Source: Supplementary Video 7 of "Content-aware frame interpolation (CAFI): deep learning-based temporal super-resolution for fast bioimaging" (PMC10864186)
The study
The authors adapt two deep learning networks, DAIN (Depth-Aware Video Frame Interpolation) and ZS (Zooming SlowMo), to predict missing images between pairs of microscope frames, and test them on many kinds of recordings.

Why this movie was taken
It is the brightfield test case. Living SH-SY5Y cells were imaged in brightfield on a Leica SP5 confocal (63x, 1.4 NA oil), one frame per second. The image is grey, with no fluorescent marker or colour code; the paper mentions lipid droplets in these cells. Every second frame was removed, once (2x) or twice (4x, called iCAFI), and the gaps were refilled by the networks. A title card opens the 2x part. At the end, four panels show the same field: Ground Truth (all frames, top left), Input (reduced frames, bottom left), iCAFI (DAIN) (top right) and iCAFI (ZS) (bottom right); the layout of the other parts is not certain. A clock is printed in each panel. Scale bars 10 µm (full view) and 4 µm (zoom).

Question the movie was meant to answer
How closely do the refilled sequences match the real recording, and where do they differ from it?

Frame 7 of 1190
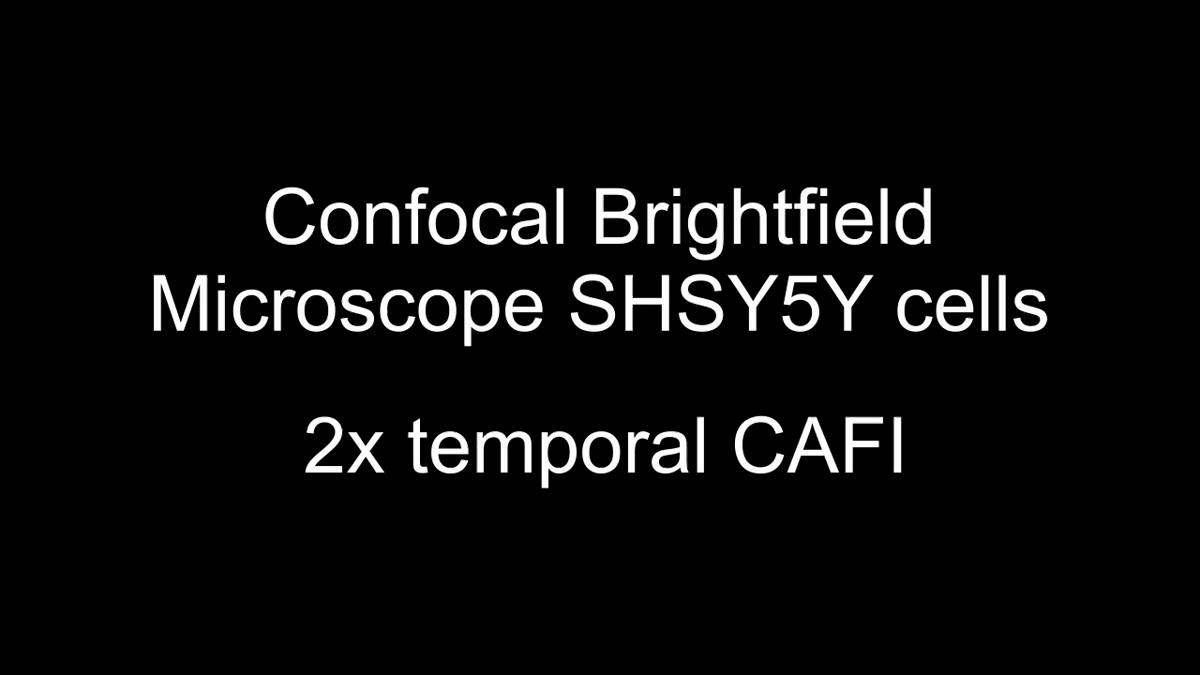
SH-SY5Y cells are a human neuroblastoma line, derived from sympathetic-lineage tumour cells, that grow attached to the dish, divide, and put out short neurite-like processes. In cells like these, dynein and kinesin haul vesicles, mitochondria and lipid droplets along microtubules in bursts, with pauses and reversals, while actin assembly pushes out and withdraws the cell edge. Lipid droplets are neutral-fat stores wrapped in a phospholipid monolayer. Their high refractive index makes them stand out in unlabelled brightfield, although without a marker a given granule could also be a lysosome or another vesicle.

The experiment asks whether networks can restore such movements after real frames are removed. At one frame per second, dropping every second frame leaves two-second gaps, and doing so twice leaves four. Edges that creep should be easy to refill. A motor-driven organelle travelling around a micrometre per second, or reversing within a gap, leaves its path ambiguous, so I would expect errors there first.

The cells' state cannot yet be judged: this frame is only the title card for the twofold test, naming the SH-SY5Y cells, and shows no cell, organelle or movement.

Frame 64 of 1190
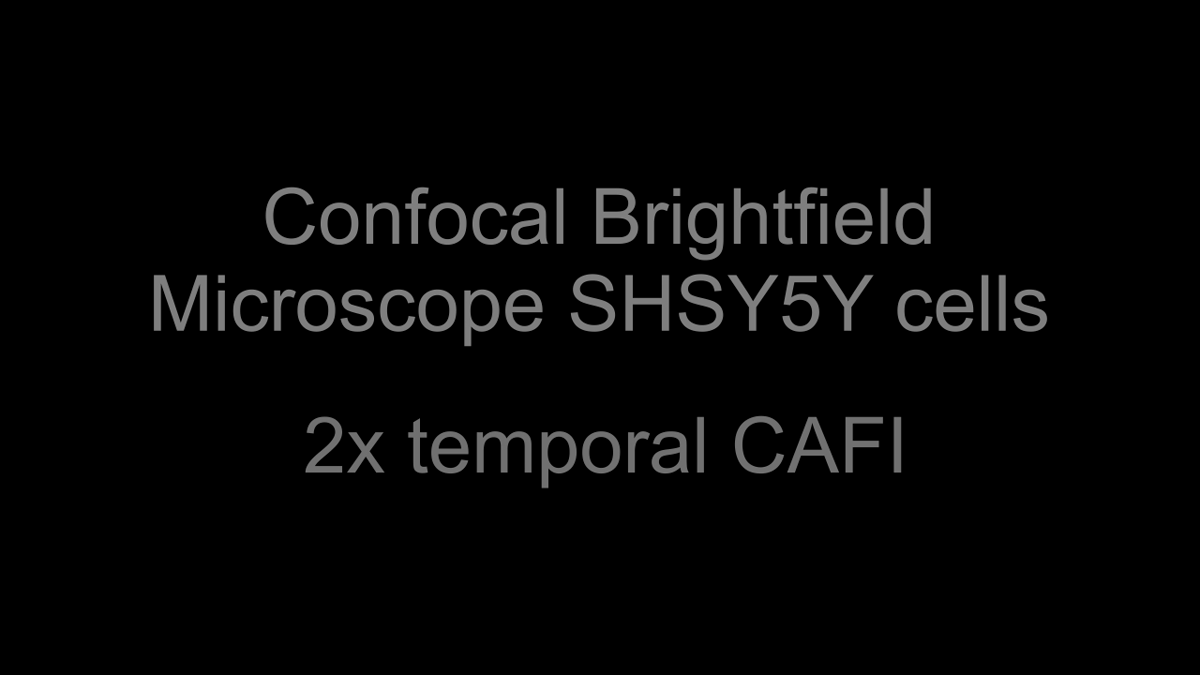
The SH-SY5Y cells are still out of view: only the title card for the twofold test is shown, and it is now fading out, so this interval says nothing about organelle transport, edge movement or cell health. No experimental time has passed for the cells either, because the card precedes the recording.

When the cells appear, the useful first reading will be the real recording on its own: which granules merely jiggle in place, as organelles do when tethered or caged by the cytoskeleton, and which make straight, directed runs that suggest motor transport. That split matters for the test, since a jiggling granule changes position at random between frames and its intermediate position cannot strictly be deduced from its neighbours, whereas a steady run can. This is an expectation, not something the movie has shown yet.

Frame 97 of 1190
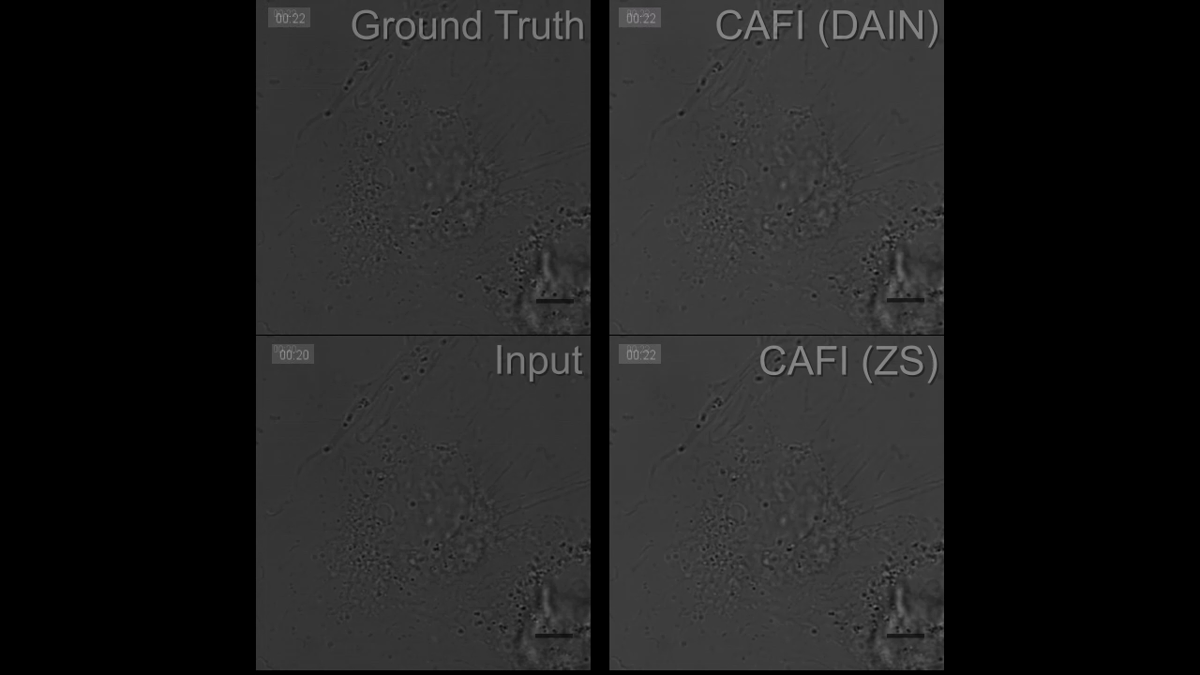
The SH-SY5Y cells come into view, and the central one is very flat and spread, with organelles crowded around a central, more granule-poor region that probably holds the nucleus. The crowding is heaviest on one flank, as expected where microtubules converge and dynein gathers cargo, though no microtubules are visible. The small, dark, refractile granules are candidate lipid droplets. The neighbour at the lower right has stronger contrast and a dense rim of granules, so it is probably thicker. At the upper left, a slender process carries granules in single file, consistent with cargo confined to a narrow bundle of tracks. Fine straight fibres leave the central cell's right side, probably filopodia, retraction fibres or actin bundles.

The Input clock reads 20 s and the other three 22 s, yet the granule pattern looks nearly the same. Most organelles therefore probably moved little in those two seconds, which makes this moment an easy test. Both networks reproduce the overall layout; directed runs cannot be judged yet.

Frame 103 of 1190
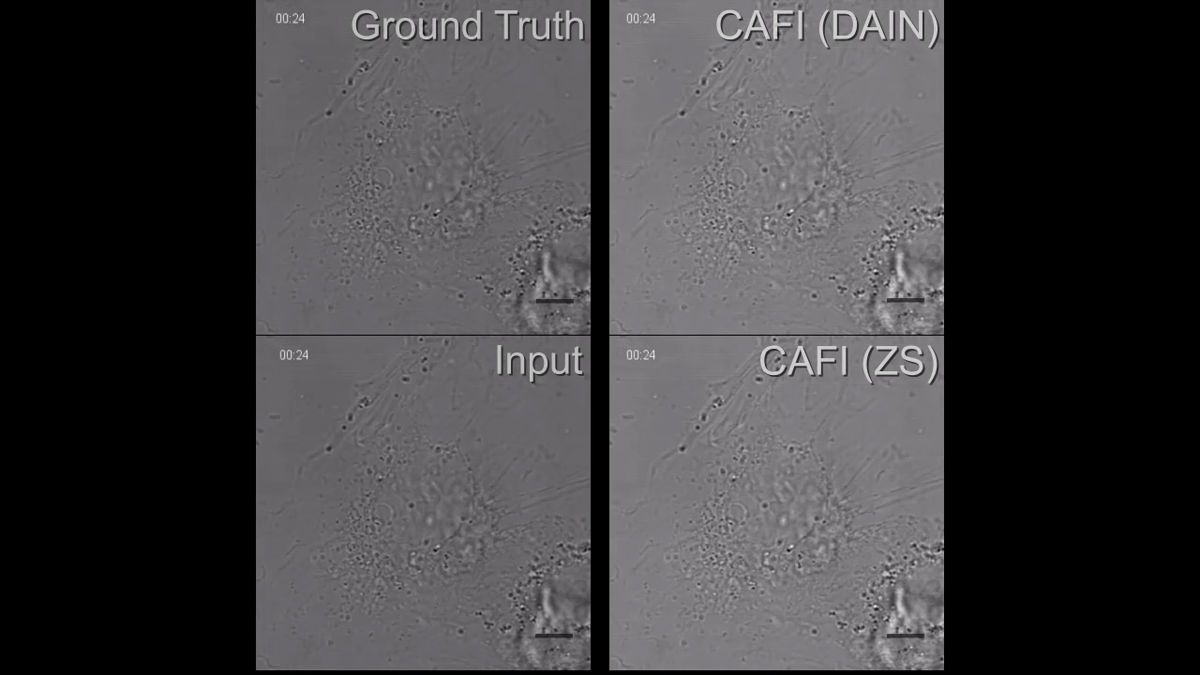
The cells hold most of their architecture over these two seconds: the crowded organelles and the fine fibres on the central cell's right side keep their places. The exception lies in the slender process, where the middle granule of the file leaves the one above it and steps about 1 µm toward the distal end while the leading granule barely moves. At roughly 0.5 µm/s that is within the range of microtubule motors in other cells, although one short step could also be recoil. No other granule clearly makes such a step, so most are probably paused, tethered or caged by the cytoskeleton and neighbouring organelles, although swaps within the crowd could go unnoticed. A few granules near the lower side of the presumed nucleus now show bright centres, as high-index lipid droplets can when they lie slightly off focus, but the view is still fading in, so I would not read this as a cellular change.

One correction: the Input clock jumps directly from 20 to 24 s while the recording goes from 22 to 24 s, so by this clock the twofold gaps are probably four seconds, not two. Both networks still match the resting layout.

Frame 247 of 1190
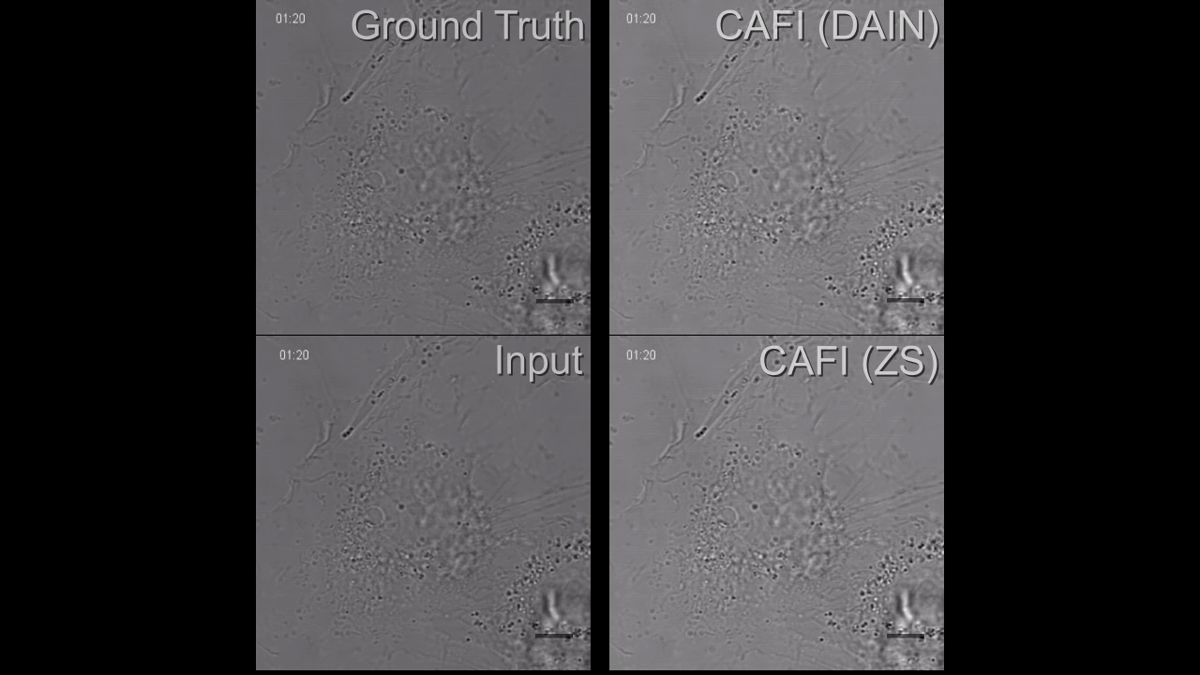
The slender process is being withdrawn slowly toward its base: its leading granule moves back about 6 µm in 56 s, a nearly steady 0.1 µm/s, probably as adhesion weakens and actomyosin contracts the shaft. Cargo inside also travels the other way. Two touching granules run outward between about 46 and 52 s and reach the leading one, and a single granule follows by 56 s, so the tight row at the end is built at least partly by outward transport, probably motor-driven, and not by withdrawal alone.

At 24 s a tapering strand continues beyond the leading granule. The cargo-filled end backs out of it and is rounded by 80 s, leaving the strand aside as a slack retraction fibre would be. Short threads appear beside the leading granule from about 26 to 30 s. One is straight and about 7 µm long by 52 s, then kinked and swung aside by 80 s, as a poorly attached retraction fibre or filopodium might be.

The central cell's dark granule and ring-shaped body shift nearly 3 µm toward the process while objects on the dish stay put, so its cytoplasm probably moves as a body. Bright-centred granules persist, though individual ones come and go. All four clocks read 80 s, so this is probably a retained frame and agreement here tests little.

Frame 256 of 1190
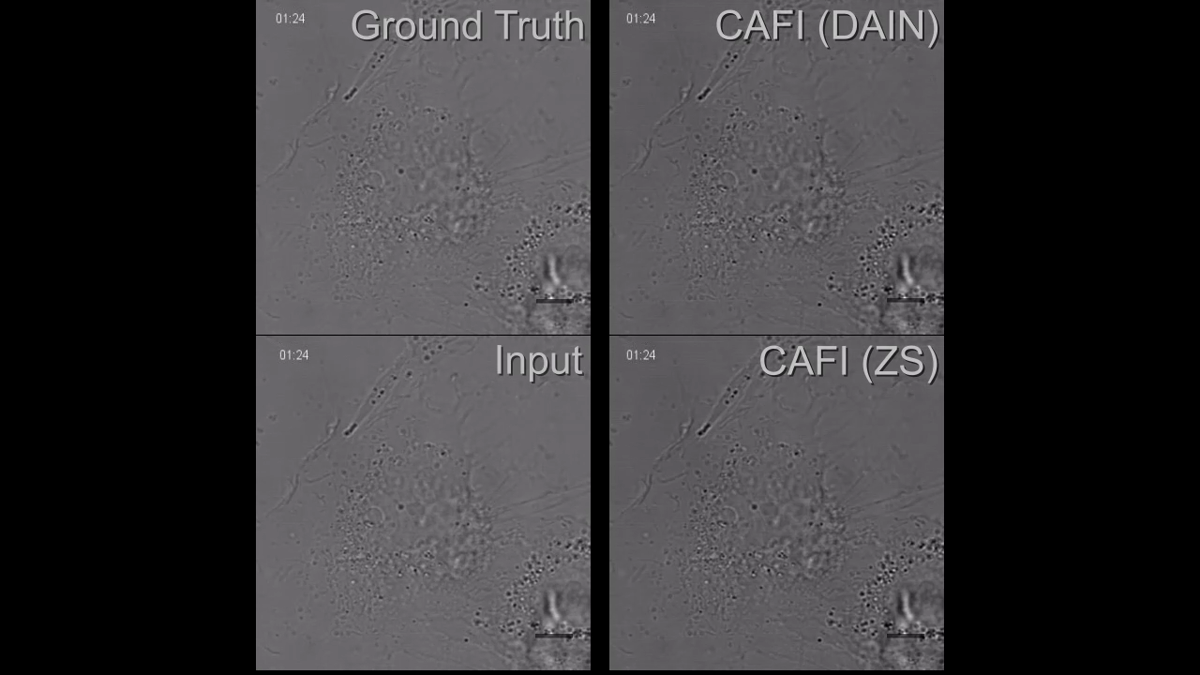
The thread beside the withdrawing process bends freely at one end and appears anchored at the other. Between 80 and 84 s its sharp kinks smooth out and its upper end gathers into a small knob, while its lower end keeps its place. This supports the earlier reading of a slack, poorly attached fibre: probably thermal motion or fluid flow moves it, although recoil of tension stored in its membrane and actin could produce the knob.

The process tip creeps roughly another micrometre toward its base, within the uncertainty of so short an interval. Farther up the shaft, granules that nearly touched now stand slightly apart, so some cargo probably moves independently within the shaft as the end shortens. The central cell's ring-shaped, vacuole-like body and the dark granule beside it hold still, as tethered or caged organelles would.

All clocks again read 84 s, so the refilling was tested at 22 s past the minute, where the changing thread is the hardest target.

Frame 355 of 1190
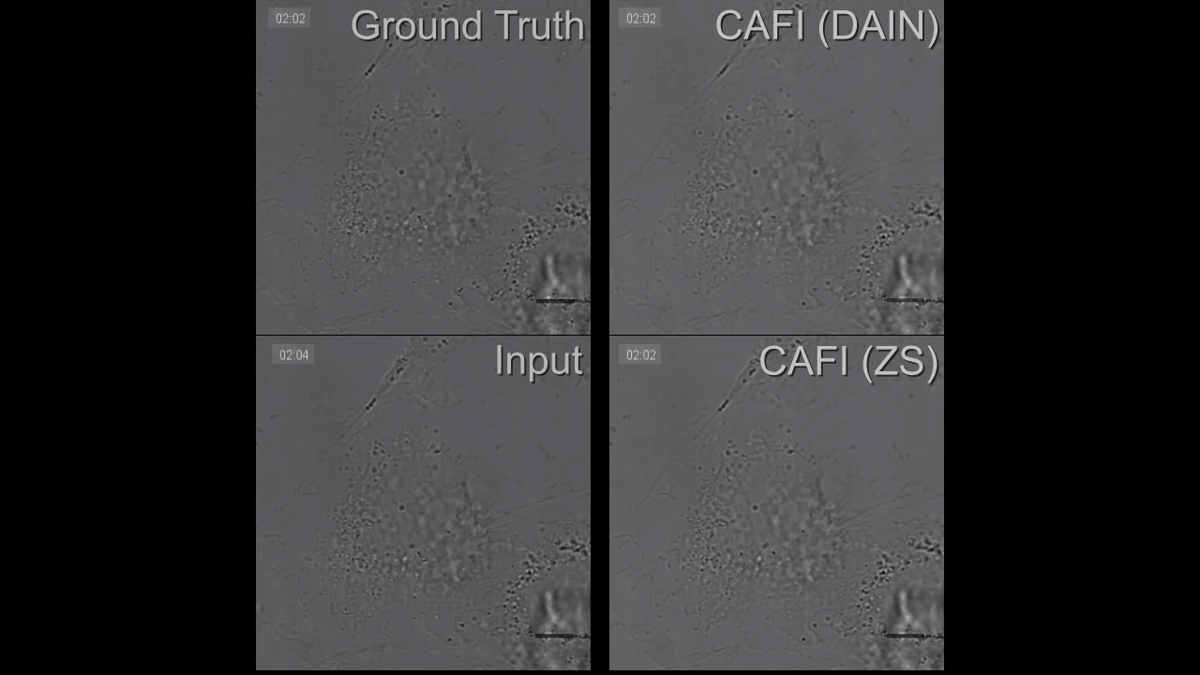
The slender process keeps withdrawing, and its granule-bearing end moves back another 8 µm or so in 38 s. At about 0.2 µm/s this is twice as fast as before, rising to nearly 0.3 µm/s after about 108 s, as might happen when adhesions give way under actomyosin tension. Along the vacated path a strand remains. It could be a retraction fibre, or an emptied sheath through which dynein draws the cargo back.

The loose thread falls into line with this strand by about 92 s. Farther out the strand thickens into a curved ribbon, and by about 115 s it has been drawn into a thin, straighter line with a side branch, still reaching back to the process end. It is therefore probably still anchored at its far end and pulled straight as the process shortens. Its far part becomes hard to see only at about 122 s, as the view begins to dim, so breakage cannot be told from fading or a change of focus. The central cell's organelles show no clear long run. Bright-centred granules are about as numerous throughout, so their appearance does not depend on fading contrast.

At 122 s, with Input at 124 s, both networks place the process tip correctly; motion this slow and steady is easy to refill.

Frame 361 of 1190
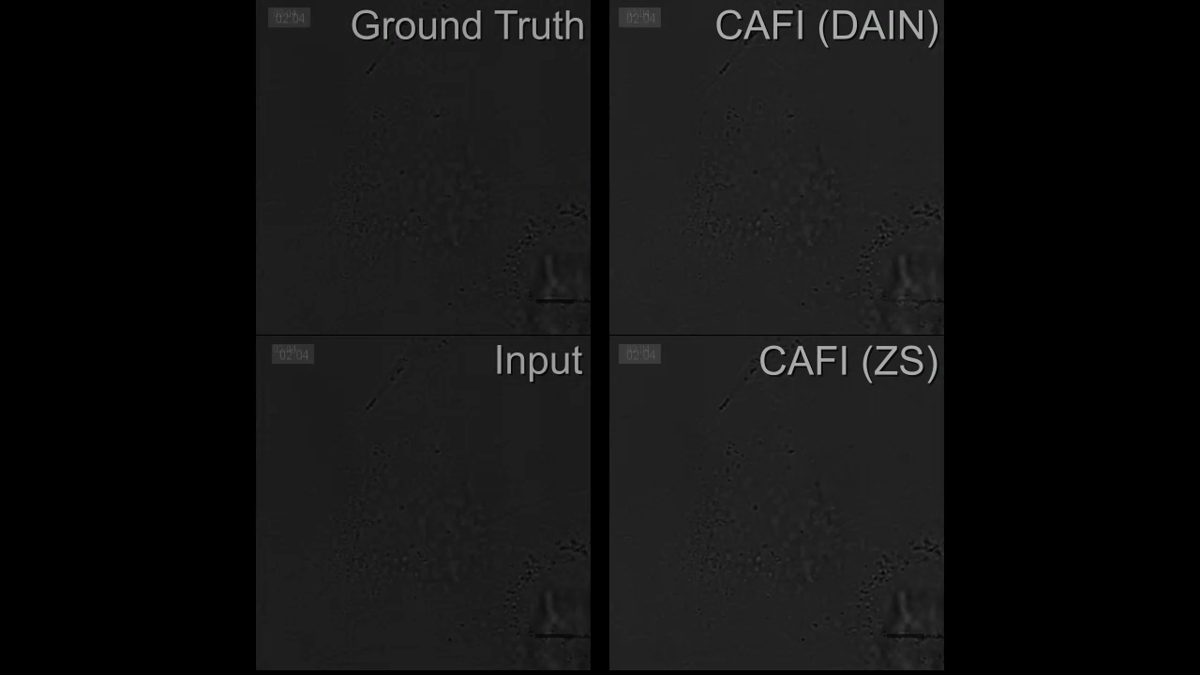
The process is still being withdrawn in these last two seconds of the sequence. Its granule-bearing tip moves about 0.4 µm toward the base while the central cell and the neighbour stay nearly in place, so contraction continues at the earlier rate of about 0.2 µm/s. The central cell's larger dark granules and the neighbour's granule rim hold position, as tethered or caged organelles would.

The central cell's fine fibres and smaller granules disappear only because the view fades out, so they should not be read as retracted or dispersed. Bright-centred granules were just as common before the fade began, so fading is not their cause; they are more likely to be droplets lying slightly above or below the focal plane.

All clocks read 124 s, probably a retained frame, so the networks' agreement here adds little. Within this sequence, slow withdrawal was refilled well.

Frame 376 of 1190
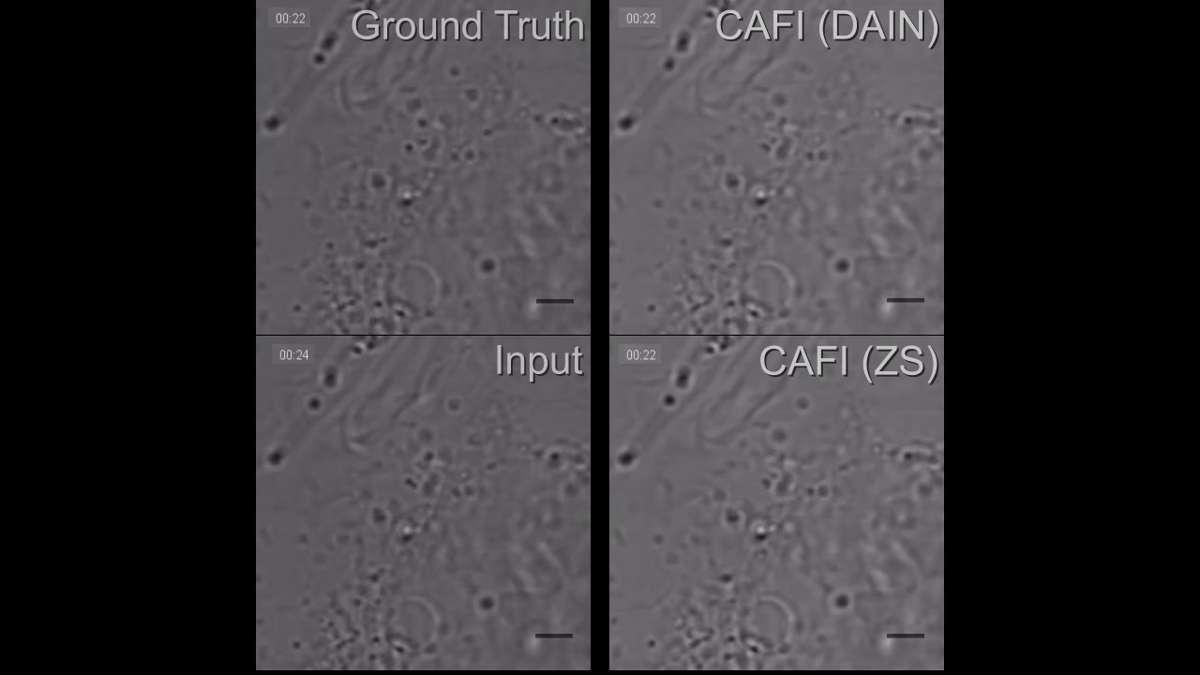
The slender process carries at least one moving granule, probably motor-driven, beside cargo that stays put. The sequence has restarted at 20 s in close-up, so the process looks long again because time was reset, not because it regrew. Between 22 s in the recording and 24 s in Input, the granule just below the upper one shifts about 1 µm toward the tip, while the tip and the upper granule move far less. That is roughly 0.5 µm/s, within the range for microtubule motors in other cells, though one short step could also be elastic recoil.

At 22 s both networks place this granule too far toward the tip, because it had not yet set out: between 20 and 22 s it drifts slightly toward the base. In the central cell, they also smear two compact granules that the recording resolves. The ring-shaped body and its neighbouring granule hold still and are refilled well.

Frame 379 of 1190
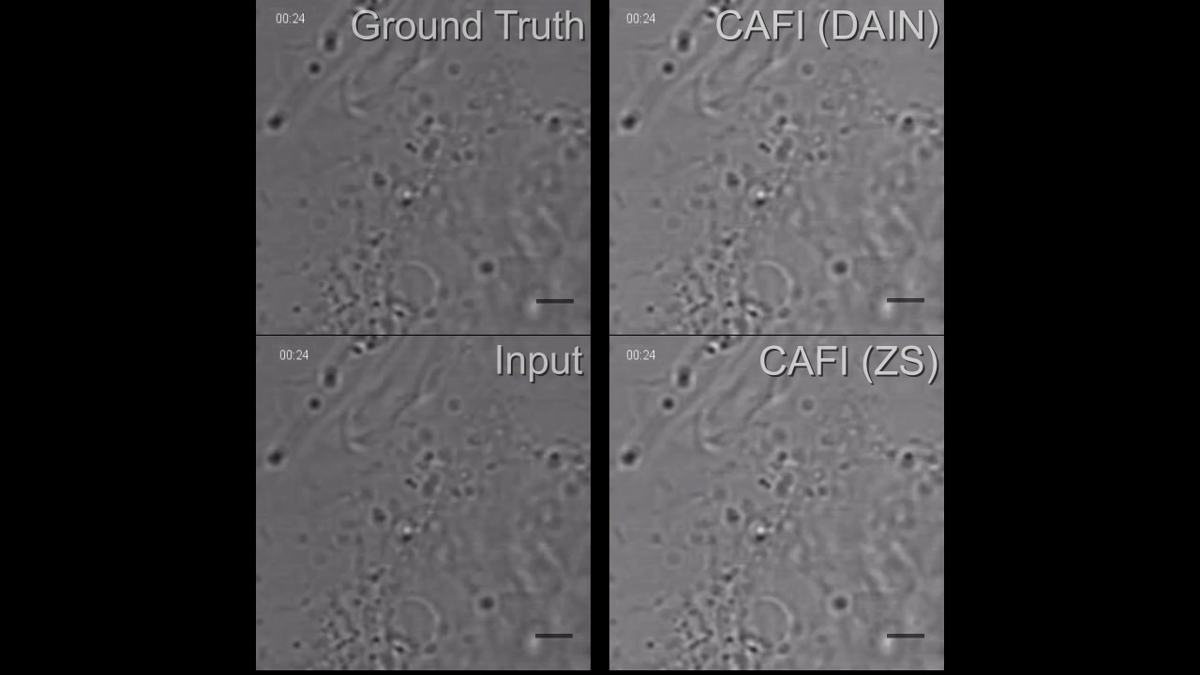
The slender process now carries cargo against its own withdrawal. In the recording, its middle granule moves about 1.2 µm toward the tip between 22 and 24 s, while the tip creeps roughly 0.4 µm toward the base and the upper granule barely moves. Recoil or contraction of the whole shaft should carry neighbours together, so these opposite movements favour a motor-driven step over the elastic recoil I had left open. Which motor is unknown, because microtubule polarity is not visible.

In the central cell, the upper of the two compact granules shifts nearly 1 µm sideways, and the lower one becomes a short double body. It could be two touching droplets turning or separating, or one granule tilting. The ring-shaped body and its dark neighbour stay put.

Both networks sharpen these granules at 24 s, but this is probably a retained frame. Their smearing and misplacement at 22 s therefore fit averaging of motion they could not trace.

